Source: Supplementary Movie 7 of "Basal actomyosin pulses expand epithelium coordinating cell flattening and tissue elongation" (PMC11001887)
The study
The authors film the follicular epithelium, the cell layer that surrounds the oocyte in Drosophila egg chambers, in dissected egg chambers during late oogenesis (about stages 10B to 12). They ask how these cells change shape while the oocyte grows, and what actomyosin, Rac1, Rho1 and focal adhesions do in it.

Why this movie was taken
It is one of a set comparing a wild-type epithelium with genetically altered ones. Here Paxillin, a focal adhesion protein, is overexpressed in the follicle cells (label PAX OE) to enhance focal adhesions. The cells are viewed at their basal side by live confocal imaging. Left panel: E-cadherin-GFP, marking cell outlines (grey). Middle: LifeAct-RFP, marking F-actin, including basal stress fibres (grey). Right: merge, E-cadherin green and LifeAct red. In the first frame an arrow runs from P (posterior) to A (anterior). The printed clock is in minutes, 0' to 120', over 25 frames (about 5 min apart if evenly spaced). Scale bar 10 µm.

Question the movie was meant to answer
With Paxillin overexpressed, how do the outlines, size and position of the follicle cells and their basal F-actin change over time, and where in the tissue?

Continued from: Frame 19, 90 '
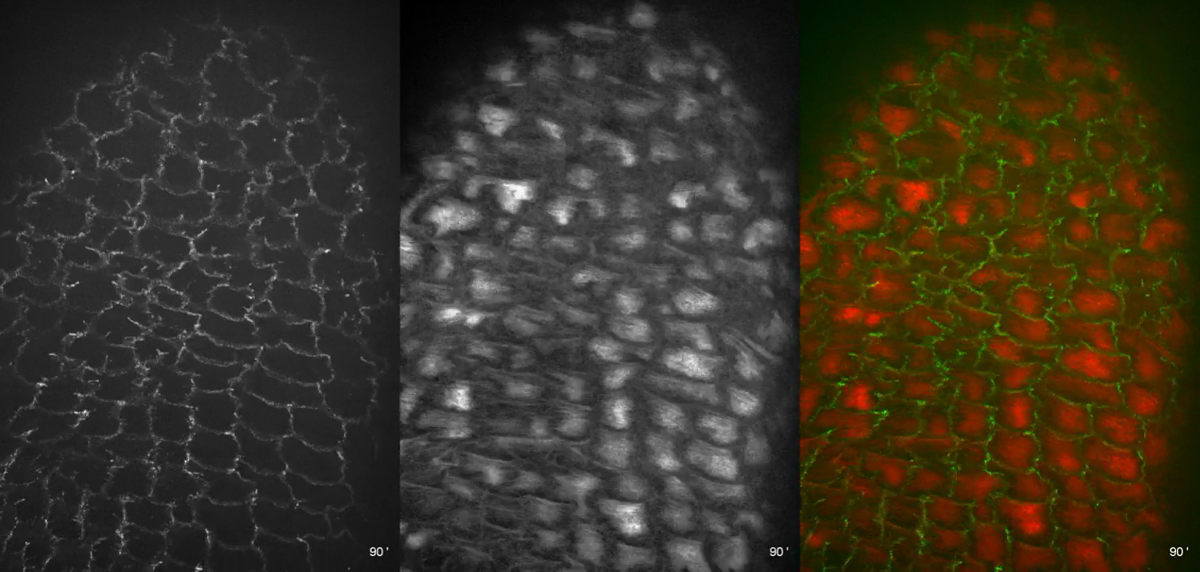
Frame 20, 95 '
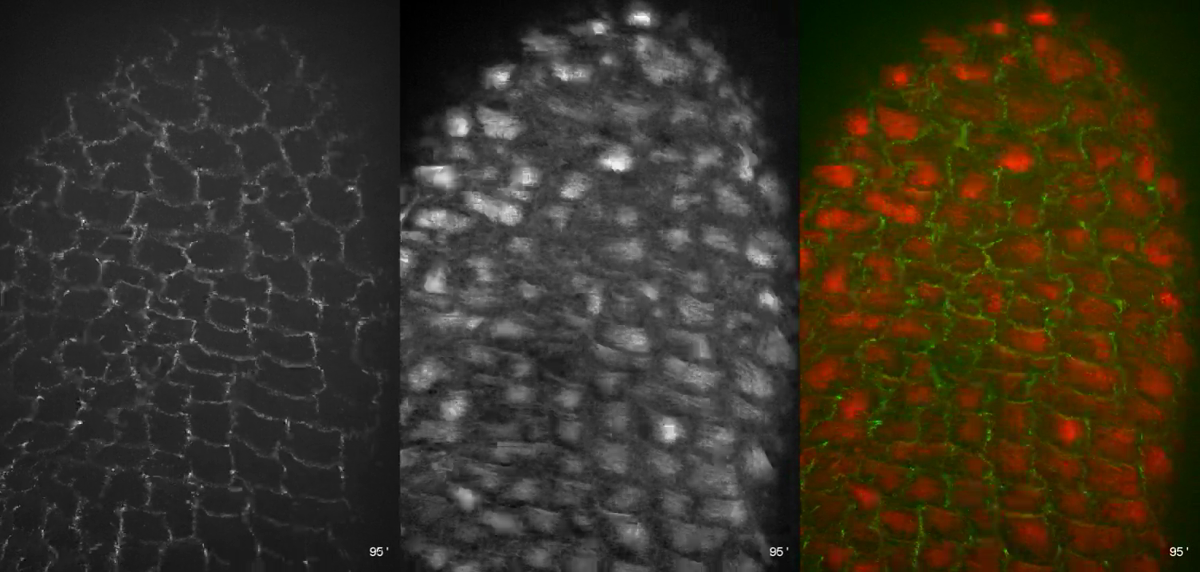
The follicle cells are moving their strongest basal actin back to the posterior, while arrays on the more uniformly patchy anterior flank mostly fade within their cells. By 95', several bright, broad patches line one posterior shoulder, and a modest posterior cluster away from the rim has condensed into a compact one. On the anterior flank, many arrays keep their arrangement and striations but dim, including a large block, a bent array and a long transverse one. Their organisation thus seems to outlast the peak of actin accumulation, perhaps aided by extra Paxillin. The cells still do not act together: a faint spot near that rim becomes a bright knot, and one anterior array intensifies as others weaken.

On the opposite anterior side, fine fibres continue to give way to soft patches. E-cadherin outlines stay continuous and open, now including rectangular cells toward the anterior that are wide around the egg but short along it. The sheet is also displaced as a whole: posterior, mid-body and anterior cells all move 2.5–3 µm toward the anterior with their neighbours, faster than in earlier intervals, and the posterior third stretches by about another 3%. The egg chamber's posterior end does not follow them forward, so the cells are moving relative to its outline.

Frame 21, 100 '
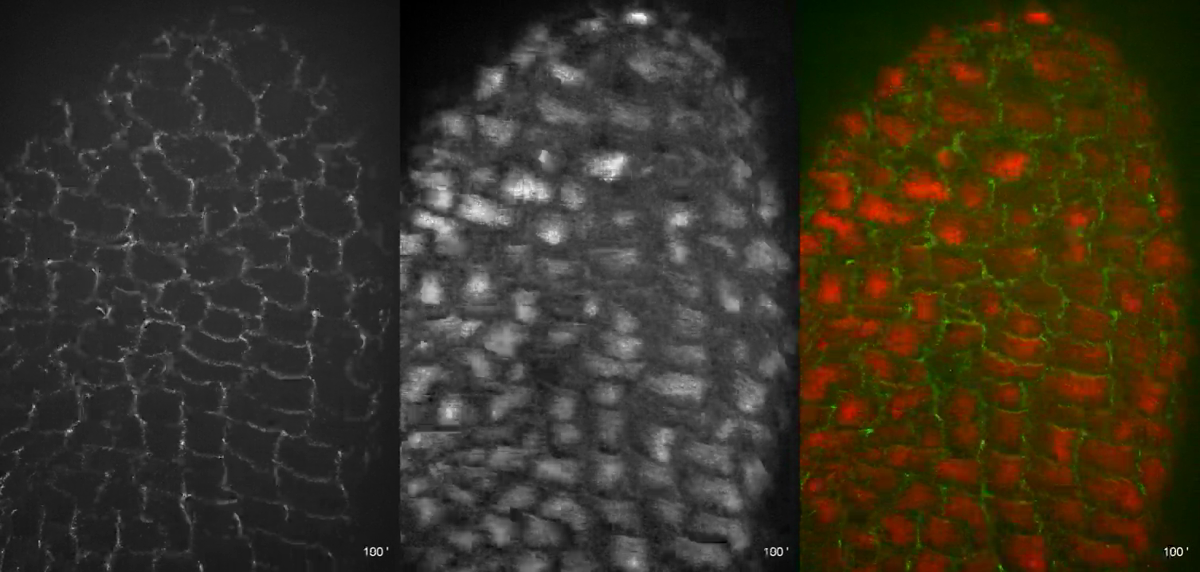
The follicle cells are extending the patchy state across most of the anterior, while strong pulses persist toward one posterior flank. By 100', most anterior cells carry their own broad actin block inside the E-cadherin outline, separated from the next by a darker border. The side that still held fine fibres at 90' is now included, which supports patch formation over a one-frame focus effect, although the blocks' soft edges leave some doubt.

On the posterior flank, one modest array grows broad and bright, and two faint neighbours nearby condense into compact knots. The bright central patch widens instead, and a mid-body block thins into fine parallel fibres, perhaps relaxing. The bright anterior knot of 95' also dims, so extra Paxillin still permits rapid turnover.

E-cadherin stays continuous and open, and the regions now differ plainly. Posterior cells have a typical outlined area of about 200 µm², against about 150 µm² at the start, and the sheet there lengthens by about 3% more. Mid-body cells shorten slightly along the P–A axis and widen around the egg, into a ladder of flat rectangles. The whole sheet moves another 2.5–3 µm toward the anterior with neighbours kept together, so spreading is by cell shape change, not visible neighbour exchange.

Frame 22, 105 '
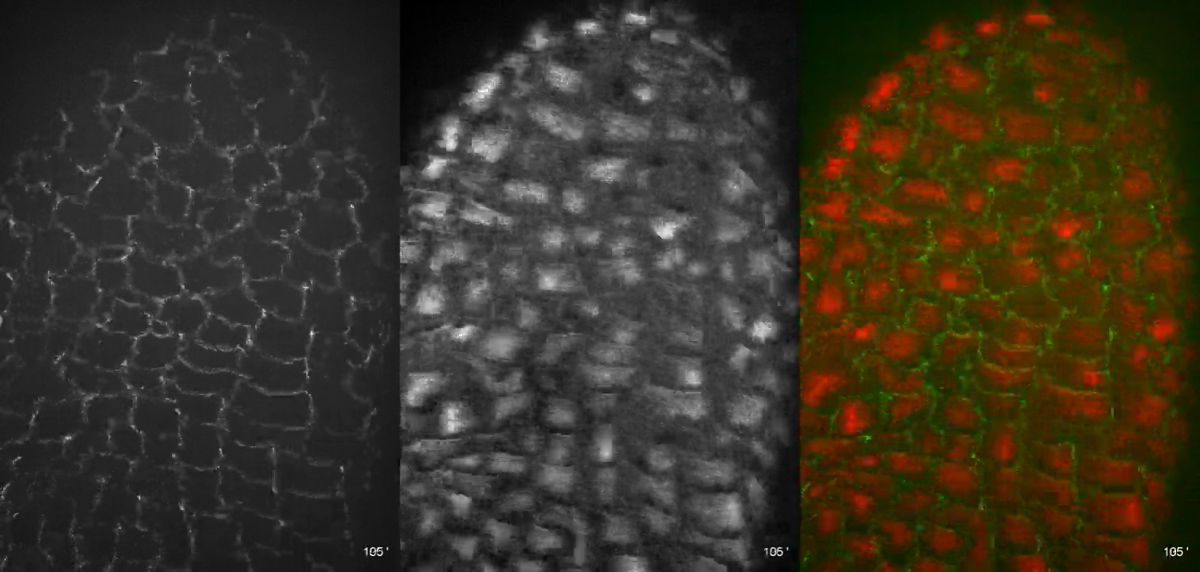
The follicle cells along the posterior flank are coming down from the actin peak of 100', while single cells elsewhere take their turn. The bright central patch and its flank neighbours dim by 105' but stay in their cells, and several now resolve into striated, transverse blocks. This fits relaxation or partial disassembly of fibres whose end anchors hold, perhaps helped by extra Paxillin. Meanwhile, a mid-body cell with faint parallel fibres gains a bright core with fibres trailing from it, and a modest spot across the tissue becomes a strong, wedge-shaped patch. Actin also strengthens at the posterior rim, though the surface is cut obliquely there.

The anterior cells mostly keep separate blocks, one of them brightening near the opposite flank, but longer transverse fibres show again on the first side. The patchy state is therefore not uniform or fixed.

E-cadherin outlines remain continuous and open, with broad posterior cells beside smaller mid-body ones. Further enlargement is small in this interval, but the sheet's advance is not: cells at all levels move 3–4 µm toward the anterior, blocks and borders together, at roughly 0.7 µm per minute. Arrays seen to keep their place are thus keeping it within a moving epithelium.

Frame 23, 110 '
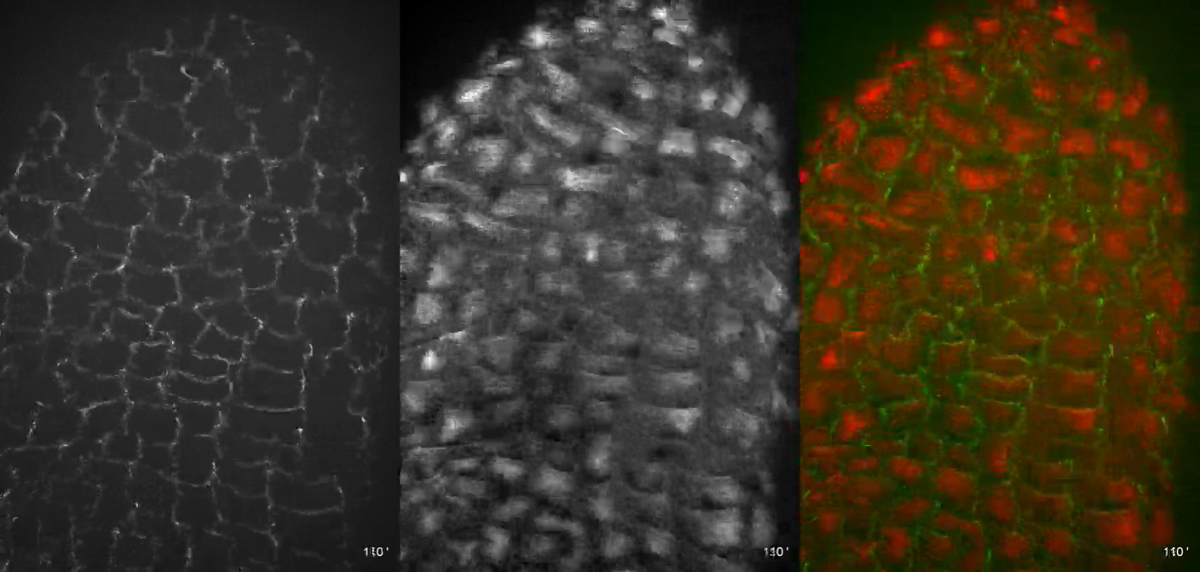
The follicle cells are shifting their actin activity back toward the posterior, while mid-body cells let their patches down into fine transverse fibres. By 110', broad arrays line both posterior shoulders, several elongated or curved with visible fibres. In the mid-body, blocks distinct at 105' have softened and parallel fibres span the cells again, consistent with partial relaxation, although loss of fine detail in these late frames leaves some doubt. The wedge-shaped patch and a knot on the flank opposite the first shoulder have faded, and a new compact knot has formed on the first flank, so pulses still come and go within one interval. Two oblique arrays near that posterior flank keep their shape and pairing, suggesting anchorage that outlasts single pulses.

E-cadherin borders remain continuous and open. The sheet keeps its advance toward the anterior, by 2–3 µm in this interval with neighbours unchanged. The chamber's posterior end meanwhile reaches farther back, out of the field, and the visible posterior end broadens, so the cells are not simply riding on a chamber that drifts forward. A sheet carried along as posterior cells spread over a growing oocyte fits better, though slow pitching of the chamber could add to it and help fill the far shoulder.

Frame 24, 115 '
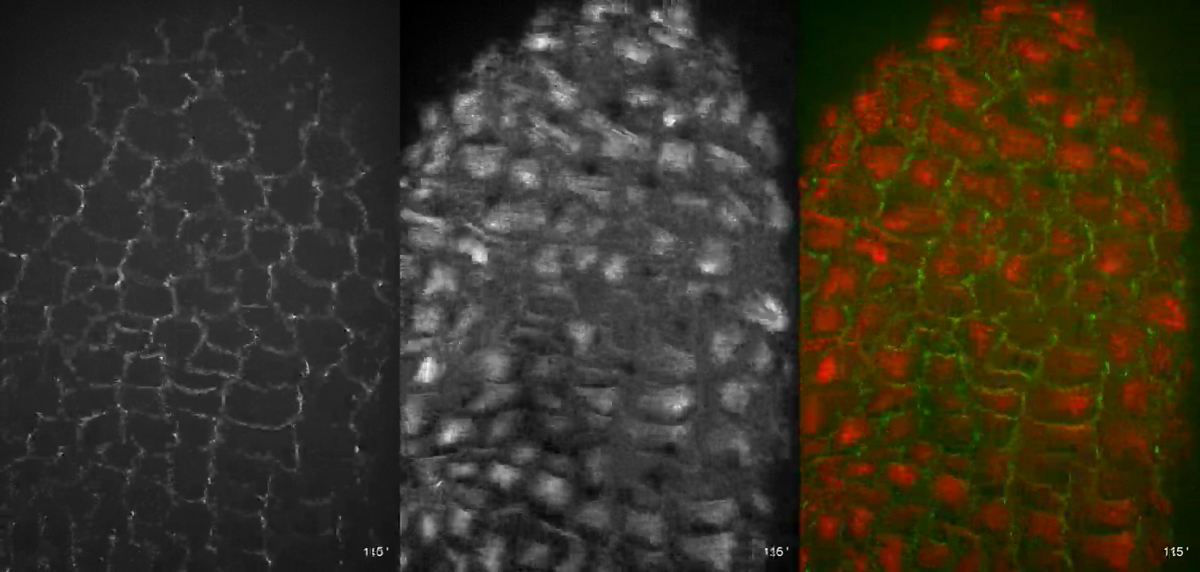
The follicle cells keep pulsing locally while most arrays stay in their own cells, so pulses still do not spread as a wave. By 115', a modest mid-body array at one flank has become an intense fan of fibres. Farther inside, a broad block gains a bright core along one edge, while two nearby cells trade places: a bright patch softens and its faint neighbour strengthens. A compact knot appears near the same posterior shoulder, where other arrays dim into visible fibres. On the opposite flank, one of the paired oblique arrays draws into a bright knot with a thin tail, probably myosin-driven shortening from a retained anchor; that pair was therefore stable only in position.

Patches and E-cadherin borders advance another 3–4 µm toward the anterior, mid-body cells the farthest, among the largest steps so far. Posterior cells lag slightly and the sheet there lengthens by about 4% along the P–A axis, so advance and posterior spreading go together. Neighbours stay neighbours, which argues against cells crawling past one another; whether they glide over the matrix or the matrix moves with them cannot be seen. The outlines stay continuous and open.

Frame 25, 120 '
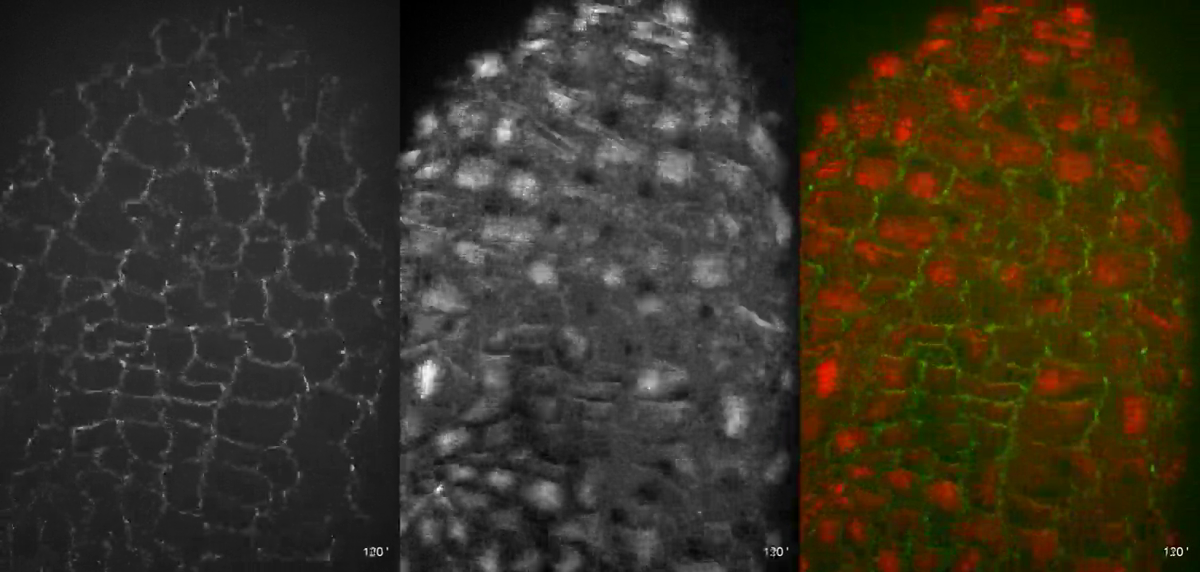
The follicle cells are still changing their basal actin out of phase as the movie ends, so two hours of filming with extra Paxillin have shown neither frozen fibres nor synchrony. The intense flank fan of 115' is reduced by 120' to a thin oblique ribbon, probably by partial disassembly that leaves one bundle, though oblique sectioning there could contribute. Farther inside, the broad block loses its bright edge and becomes even. More anteriorly, a faint array gains a bright core while its anterior neighbour fades into transverse fibres. The opposite flank's tailed knot softens, while a strong array anterior to it persists, so turnover differs between cells; frames five minutes apart are too sparse to give a pulse period.

The sheet advances another 3 µm or so toward the anterior, and more posterior cells come into view over the pole. The network remains continuous. Posterior cells end large and rounded, typically about 270 µm² or 17 µm across, while mid-body cells, at about 150 µm², are smaller and wider around the egg than along it. Posterior spreading is therefore established, and the spread cells still hold strong actin blocks rather than losing them. Whether Paxillin causes that retention needs the comparison with wild type.

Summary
The follicle cells form a sleeve around the oocyte. From other work on stages 9–10B, their transverse basal stress fibres act as a pulsing corset [PMC5399299, PMC7961075]. At 0', fine fibres run mostly across the P–A axis, and the E-cadherin borders are ragged. From 25–30', posterior and flank cells gather actin into compact patches, while anterior and central cells keep fine fibres (45'); meanwhile mid-body and anterior cells shrink modestly. From about 55–65', posterior cells spread, mainly along the axis, and the sheet begins to advance anteriorly. Patches then appear along one anterior flank (75') and by 100' most anterior cells hold a separate block; long fibres partly return at 105–110'. From about 80', borders look smoother. Throughout, single arrays strengthen and fade within about 5 minutes, out of phase with their neighbours, probably through myosin-driven contraction and actin turnover. The epithelium stays continuous to the end.

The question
Outlines, position and actin all change, with a strong posterior bias. Posterior cells go from about 150 µm² (0') to about 115 µm² (45–60') and about 270 µm² (120'). Mid-body and anterior cells dip to about 100 µm² and return only to about 150 µm². These are regional medians, but cells followed individually agree in direction: posterior ones grow about 1.3-fold from 60' to 90'. Mid-body cells advance about 30 µm after 60' and posterior ones less, neighbours kept together, while the chamber's posterior end moves the other way; this fits a sheet carried by spreading and oocyte growth better than bodily drift. In the wild-type movie of this set, posterior cells also shrink, spread from about 55' and advance anteriorly, so extra Paxillin does not block spreading. The clear difference is actin: relative to the anterior, posterior LifeAct falls by about a third in wild type but nearly doubles here. With Talin knocked down, cells shrink and do not spread by 120'. Each is a single movie with its own view and stage.

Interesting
First, spread posterior cells keep strong actin blocks with extra Paxillin (120'), whereas wild-type ones become actin-poor. Reinforced adhesions may retain fibres, perhaps through Rho1. I am fairly confident of the contrast between these two movies, not of its cause, since curvature and display scaling differ. Tagged Talin and myosin in several chambers per genotype, with intensities calibrated, would test it.

Second, cells pass from fibres spanning neighbours to one actin block each (45', 75', 100'). Blocks also form in the wild-type and Talin movies, so this is probably a normal step and not a Paxillin effect. Tension may become more cell-autonomous; laser cuts before and after block formation would test this.

Third, ragged borders smooth as posterior cells enlarge (65' versus 80–90'). Folded membrane may be drawn out to allow unequal spreading. My confidence is moderate, and I would not use the frames after about 95', where fine detail is lost. Full-depth stacks with a membrane marker and tracked area and perimeter would settle it.

Fourth, actin-poor spots about 3 µm wide dot the tissue late on (105–120'), some inside cells and some near borders. They could be nuclei grazed by the section, vacuoles or openings in the basal cortex; my confidence is low. Nuclear and membrane markers would distinguish them.

